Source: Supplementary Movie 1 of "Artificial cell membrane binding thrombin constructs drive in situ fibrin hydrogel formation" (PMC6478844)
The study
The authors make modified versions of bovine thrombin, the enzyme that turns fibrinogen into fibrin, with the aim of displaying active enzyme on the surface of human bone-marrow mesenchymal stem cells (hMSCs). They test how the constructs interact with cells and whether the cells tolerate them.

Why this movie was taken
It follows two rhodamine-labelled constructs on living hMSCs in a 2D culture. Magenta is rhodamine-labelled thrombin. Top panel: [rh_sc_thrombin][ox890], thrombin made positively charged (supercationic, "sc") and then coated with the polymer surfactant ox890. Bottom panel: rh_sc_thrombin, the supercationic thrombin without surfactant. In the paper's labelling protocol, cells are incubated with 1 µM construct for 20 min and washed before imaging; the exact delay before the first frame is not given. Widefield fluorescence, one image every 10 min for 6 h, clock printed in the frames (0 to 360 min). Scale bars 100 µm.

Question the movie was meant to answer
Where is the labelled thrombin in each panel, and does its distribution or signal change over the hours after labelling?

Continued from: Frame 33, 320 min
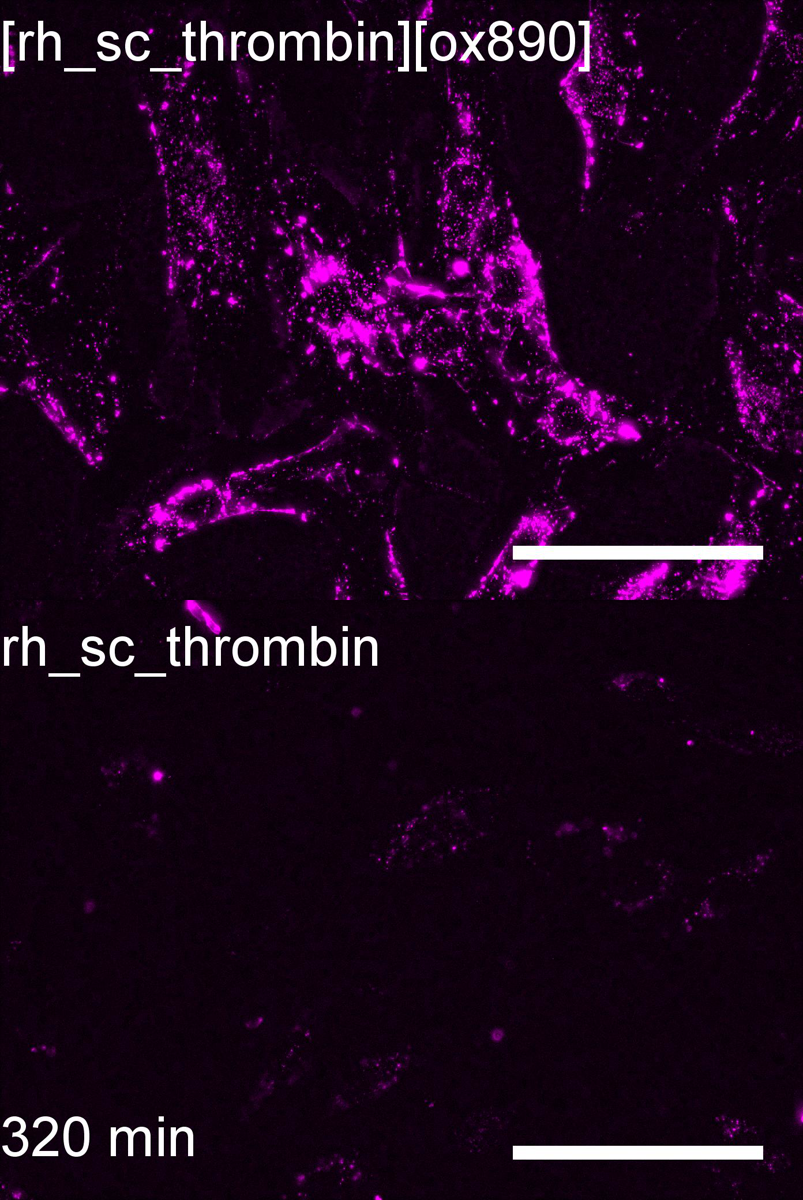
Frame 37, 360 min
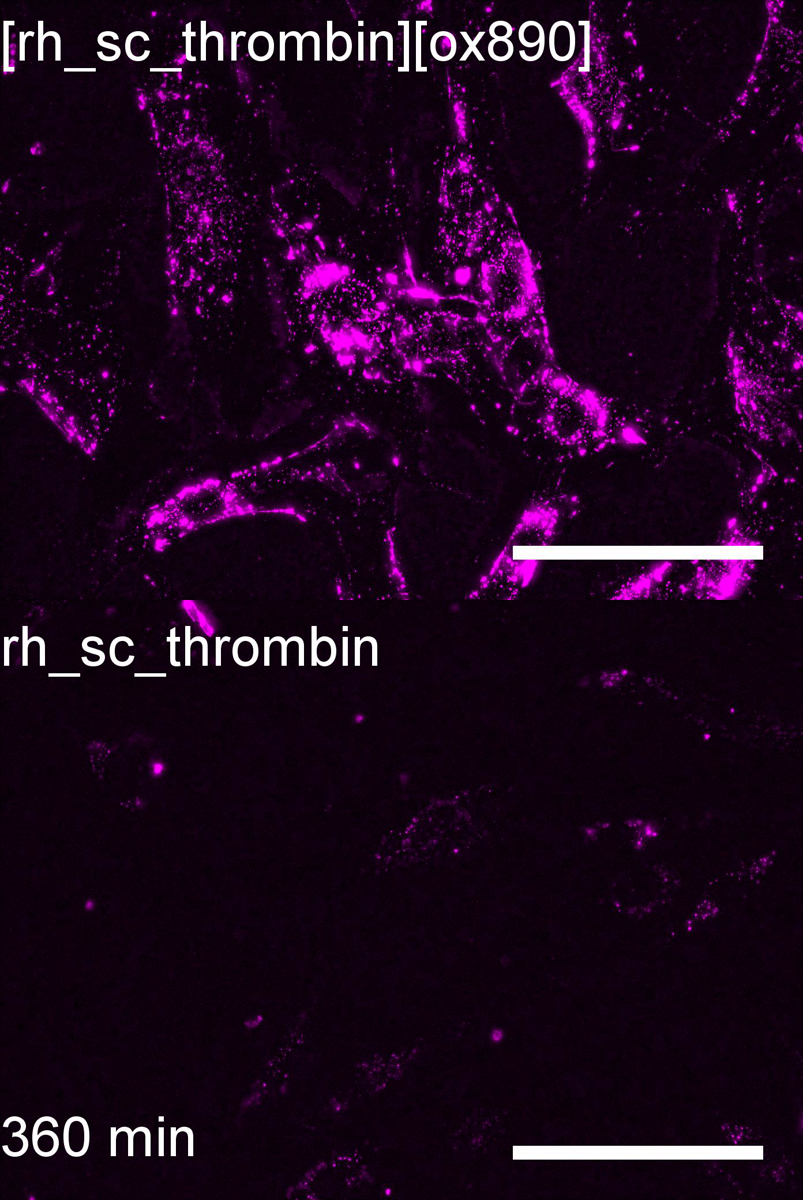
The coated cells end the six hours with thrombin in two places: a probably endosomal or lysosomal store around the nuclei and a reduced remnant at the surface. In the pointed-end cell, separate puncta on one side of the ring crowd into a nearly continuous arc by 350–360 min. Beside the group's once-thick margin, label now encloses an elongated, nucleus-like oval while the edge further down is only a thin line, so some of that "margin" signal was probably already perinuclear. The dense patches in the central cell persist, bright but no more concentrated than before. Vesicle clustering or fusion would explain the arc, though focus can blur neighbours together. The lower-left cell's long edges remain labelled, and so does the far-left cell's shortened one, so clearance is incomplete.

Cells given uncoated thrombin return to the weak signal they had at 310 min, with sparse puncta and no outline; in one cell a cluster tightens and brightens, so its label is concentrating rather than simply fading. Coated thrombin remains far more visible on and in the cells, which suggests that the coat increases and prolongs association, though the dye carried per protein is not given. The coat does not prevent redistribution, and whether the enzyme remains active is not shown.

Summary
Positively charged thrombin probably binds the stem cells' negatively charged glycocalyx, whereas the surfactant probably adds a membrane anchor. With a related coated protein on hMSCs, labelling did not need sulfated proteoglycans, unlike cationised protein alone, and both forms entered by clathrin-mediated endocytosis (PMC4557285). At 0 min, cells given coated thrombin carry it along margins, processes and bodies, while cells given uncoated thrombin show only dim puncta, suggesting earlier uptake.

By 80 min, coated cells have retracted several processes and a gap has opened below the central group; most label moves with the cells, leaving faint remnants, and puncta coarsen. From 80–110 min, puncta begin to border a nucleus-like oval in the pointed-end cell and several outlines break into beads. By 180 min, ovals are bordered in several cells and the central cell has two dense patches; by 280 min rings are clear. This fits late endosomes or lysosomes, but some edges, notably in the lower-left and far-left cells, remain labelled at 360 min.

Cells given uncoated thrombin never gain an outline; their puncta become sparser and dimmer, though a few clusters tighten.

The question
The movie answers partly. Distribution is clear: coated thrombin starts across the cell surface and in puncta (0 min), then shifts over hours toward central clusters and perinuclear rings (100, 180, 280 and 360 min), with incomplete edge clearance. Uncoated thrombin is punctate throughout, and its signal falls by more than half from its 60 min peak, mostly by 280 min. Coated signal does not fall: it rises about 1.6-fold between 180 and 360 min. Faint remnants on the substrate brighten similarly, so this is not evidence of more thrombin.

The authors' legend describes gradual internalisation of both constructs, which fits the coated cells best; uncoated label is already punctate at the start. Internalisation is likely, not proven: widefield without membrane, lysosomal or nuclear markers cannot separate surface from internal puncta. Bleaching, drifting focus in the uncoated field, saturation and unstated exposure or dye-per-protein matching limit intensity comparisons. Enzyme activity is not shown.

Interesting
First, several coated cells retract in the first 80 min, but others do so later: the far-left cell's labelled edge withdraws about 25 µm between 180 and 360 min. Human MSCs express PAR1 and PAR2 (PMC4055141), so active thrombin could signal to the cytoskeleton, but ordinary motility or imaging stress could explain it; an uncoated cell also reverses and crawls away after about 130 min. Low confidence; compare unlabelled cells, catalytically inactivated coated thrombin and a PAR1 antagonist, using a membrane dye to see edges in every condition.

Second, cells, and even parts of one edge, redistribute label at different rates. The central cell forms dense patches while the upper-left cell stays more dispersed, and one concave margin loses label along its far limb from about 100 min yet keeps it beside the lower-left cell to 360 min. The differences are clear, their cause is not. Curvature alone seems insufficient; local tension, endocytosis rate or bound amount could differ. Measure membrane tension and uptake per edge, and test blebbistatin.

Third, uncoated label fades while coated label persists. The coat may slow degradation or recycling, or simply supply a larger, continuing surface pool; the related coated protein was retained for up to 10 days, against less than 6 for the cationised form (PMC4557285). Moderate confidence in the fading, part of which is defocus, and low in the mechanism. Test with matched exposure, bleaching controls, LAMP1 colocalisation, lysosomal inhibitors and surface quenching.

